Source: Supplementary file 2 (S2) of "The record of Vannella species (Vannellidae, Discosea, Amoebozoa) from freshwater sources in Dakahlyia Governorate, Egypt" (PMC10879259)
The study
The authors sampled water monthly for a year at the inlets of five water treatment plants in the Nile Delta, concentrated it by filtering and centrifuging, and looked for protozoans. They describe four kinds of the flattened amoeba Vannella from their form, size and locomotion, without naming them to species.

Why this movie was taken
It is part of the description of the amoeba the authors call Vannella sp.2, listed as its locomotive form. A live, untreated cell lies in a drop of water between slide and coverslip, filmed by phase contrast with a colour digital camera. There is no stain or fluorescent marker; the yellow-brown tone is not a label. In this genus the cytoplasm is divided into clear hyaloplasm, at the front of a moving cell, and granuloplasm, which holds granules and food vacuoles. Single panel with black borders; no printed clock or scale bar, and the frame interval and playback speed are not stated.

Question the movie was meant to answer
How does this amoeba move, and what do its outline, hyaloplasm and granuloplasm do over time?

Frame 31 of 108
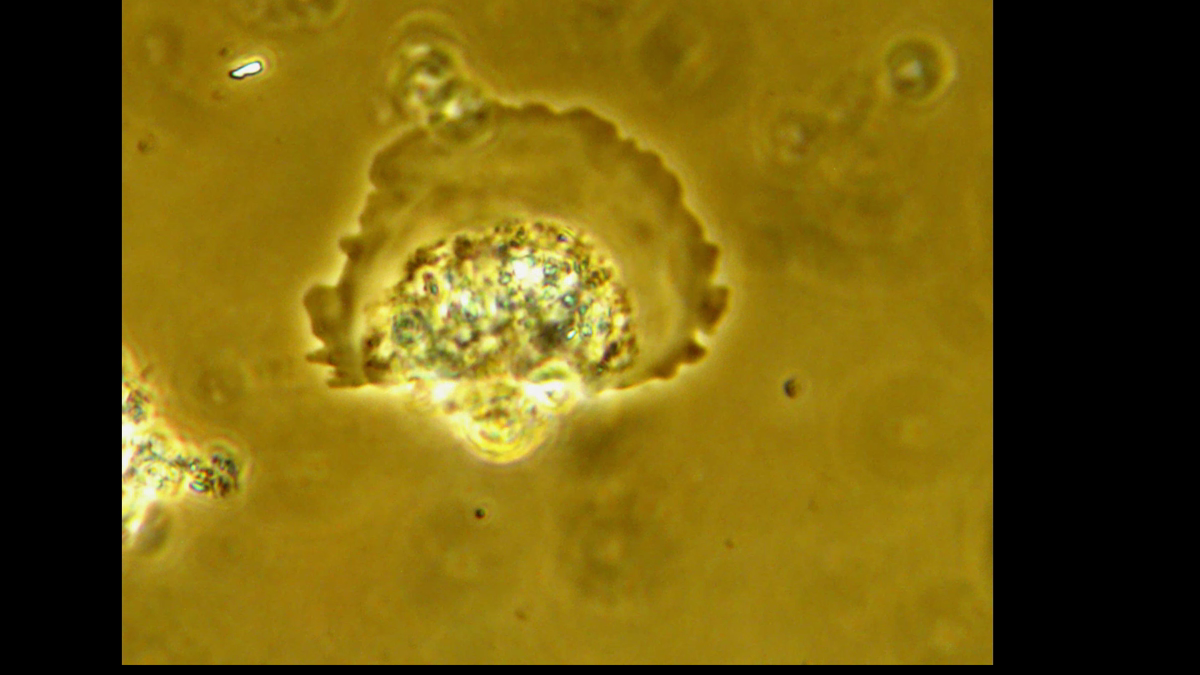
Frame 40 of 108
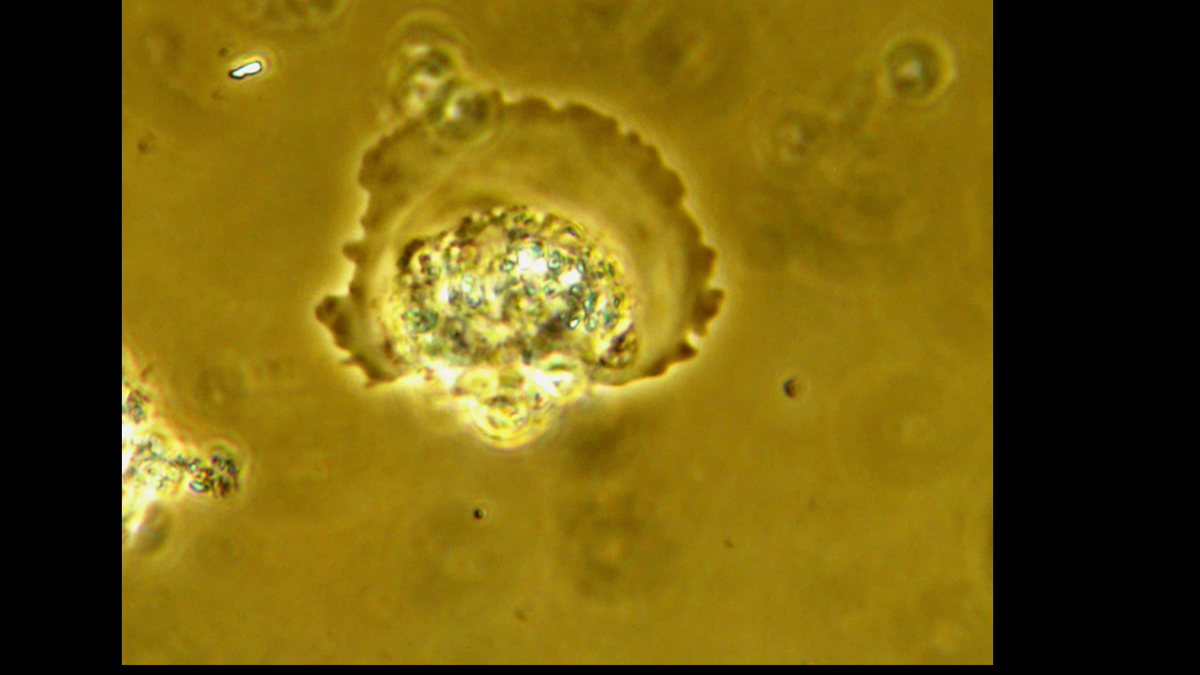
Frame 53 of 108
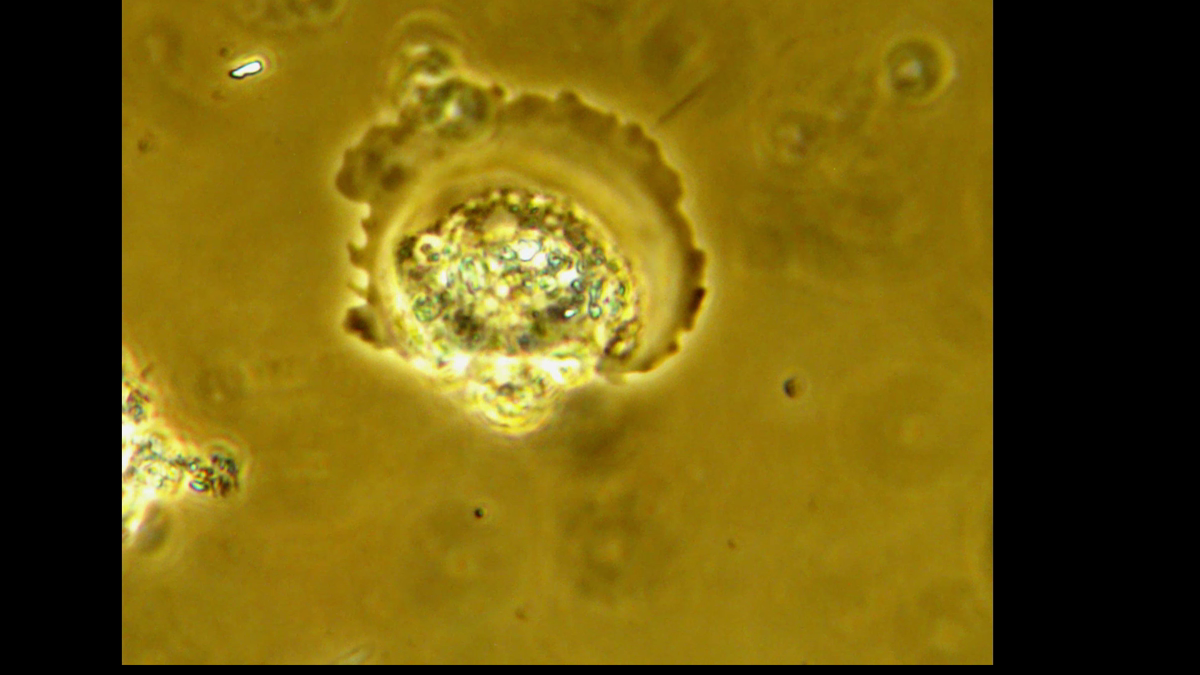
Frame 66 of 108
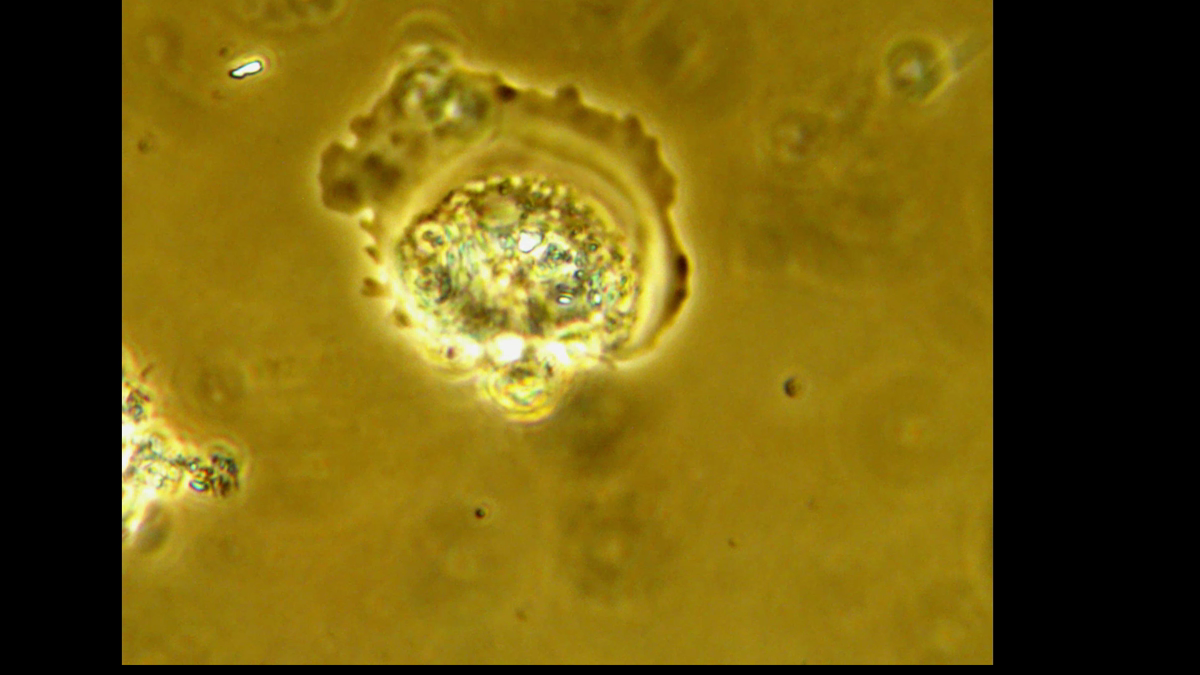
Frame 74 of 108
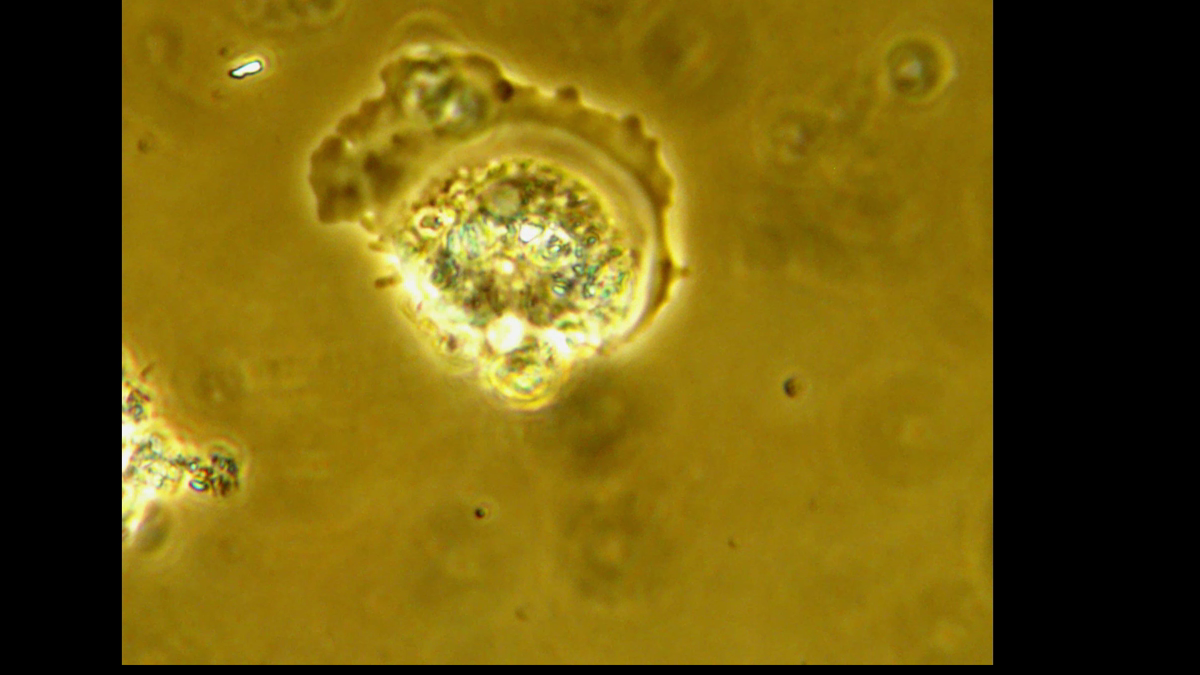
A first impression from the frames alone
The amoeba may be starting to leave the glass, shifting from the crawling form toward a raised or floating form. Seen: the flanks release, the granuloplasm rounds up and closes on the front, the in-focus sheet shrinks to uneven lobes, and from about frame 83 a faint, out-of-focus, later scalloped outline spreads where the in-focus margin withdraws. Stationary specks stay about as sharp. Known: Vannella species also have a floating form, reached after detachment. Inference: the steps here could be an ordered start of that change, with sheet extended off the glass while contacts are lost. The movie was listed only as the locomotive form, so a recorded transition would add to the description. A halo from a thickening cell, or simple reorientation, remains possible.

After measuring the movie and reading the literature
Crawling amoeba partly lifts off the glass
In the one cell filmed, the right side of a flat amoeba withdraws from focus late in the movie and a blurred rim remains beyond it while the upper-left side stays sharp, so it may be starting to float or only turning; the paper already says films cited as this movie record the change to the floating form.

Late in this movie the right flank of the amoeba withdraws from focus and leaves a blurred rim beyond it. This is one event in one cell, recorded in about 25 distinct stills. The tests that would decide its meaning, a focal stack and later footage, do not exist.

The withdrawal is clear. On a ray to the right the sharp dark margin moves in from 187 to 119 px by frame 78 and is then lost. From about frames 78-86 a glow appears outside it, and by frames 95-108 it looks like a folded, scalloped border.

Several measurements narrow the first reader's account. From f82 to f108 the outer boundary moves out on 9-10 of 25 rays and in on 12-15; only about 6 of 25, at the upper right, are believable extensions, by 5-13 px at one threshold. The rim mostly lags behind a retreating margin rather than spreading. The in-focus dark area does fall overall after f65, but not steadily. The upper-left lobes persist and advance. The right edge softens fourfold, yet at f108 it is little softer than the lower-left rim, and extra ridges are no commoner there. A halo therefore remains a serious rival, about 20%; the folded look, judged by eye, keeps me at about 75% for real sheet out of focus.

Refocusing is not a sufficient cause: stationary specks lose 10-15% of sharpness, while a true refocus in S4 changes the measure far more.

Whether the cell is leaving the glass is unproven. A one-sided release during turning (about 40%) and an early floating transition (35-40%) are about equally likely. No tail pseudopodium is seen and the film ends with sharp lobes still present. None of the 3 other movies shows such a rim, but they are other species and not controls.

The main idea is already in the source paper. Its Results cite S2 as following the transformation to the floating form, and Fig. 6 shows later stages in other fields. Fig. 5f appears to be a still of this movie near f86-90, shows the early glow without comment, and is labelled locomotive form. The paper's sequence begins with pseudopodia at the tail, which the supplied S2 does not show, and mentions no one-sided release. That detail is all that is left as possibly new. The searches found no matching vannellid sequence, but open coverage is thin.

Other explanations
(1) Turning or temporary one-sided release during crawling, about 40%. For: only the right flank is lost; upper-left lobes advance and the rear keeps moving forward; a still near f86-90 is labelled locomotive form in Fig. 5f. Against: strong rounding, no new stable fan by the end.
(2) Only a phase halo of a thickening cell, about 20%. For: the glow is smooth at first, the outline recedes on 12-15 of 25 rays, and neither edge softness nor ridge count separates the right rim from the lower-left rim at f108. Against: folded, scalloped look by f95-108 and slight outward movement on about 6 of 25 rays.
(3) Focus drift or exposure change as the whole cause, under 5%. Against: only 10-15% loss in specks, versus the clear S4 refocus. It can contribute to the softening.
(4) Debris at the upper left, or coverslip pressure or heat, could trigger (1) or floating; untested.

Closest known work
Nearest, opened: PMC10879259 (the source). Same: species, movie, a locomotive-to-floating change with lobed hyaloplasm. Different: its sequence begins with tail pseudopodia and has no one-sided release. Left as new: only that detail, in 1 cell, without an ending.
PMC10037839, opened at passages: Paramoeba perurans has flat adherent and star-shaped floating forms; those passages give no lift-off steps.
PMC11673790, opened at passages: broad hyaline area in Vannella; no detachment sequence there.
PMC9197732, abstract only: Dictyostelium adhesion.
Through the source only, not opened: ripples in V. douvresi, dorsal lobes in old V. croatica.
Eight searches found no vannellid lift-off sequence; the main taxonomic papers are probably outside the open set, so this is a weak negative.

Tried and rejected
Automatic granuloplasm and whole-cell masks failed in late stills, so no area for either is claimed and rounding is by eye. First speck boxes missed the specks, redone in a check. First illumination correction divided by zero, redone in a check. Many entries of the ray table in a check jump onto spots; only the ray also clear in the kymograph is quoted. The extra-ridge count did not distinguish the folded-looking rim from the lower-left rim at any still, so it gives no support. My earlier statement that an equally bright lower-left rim lacks an outline was not measured and is withdrawn. Streaks of f53-68 change place between stills and are probably swimming organisms (inference). S3's blur at f11-17 comes with refocus and stage movement.

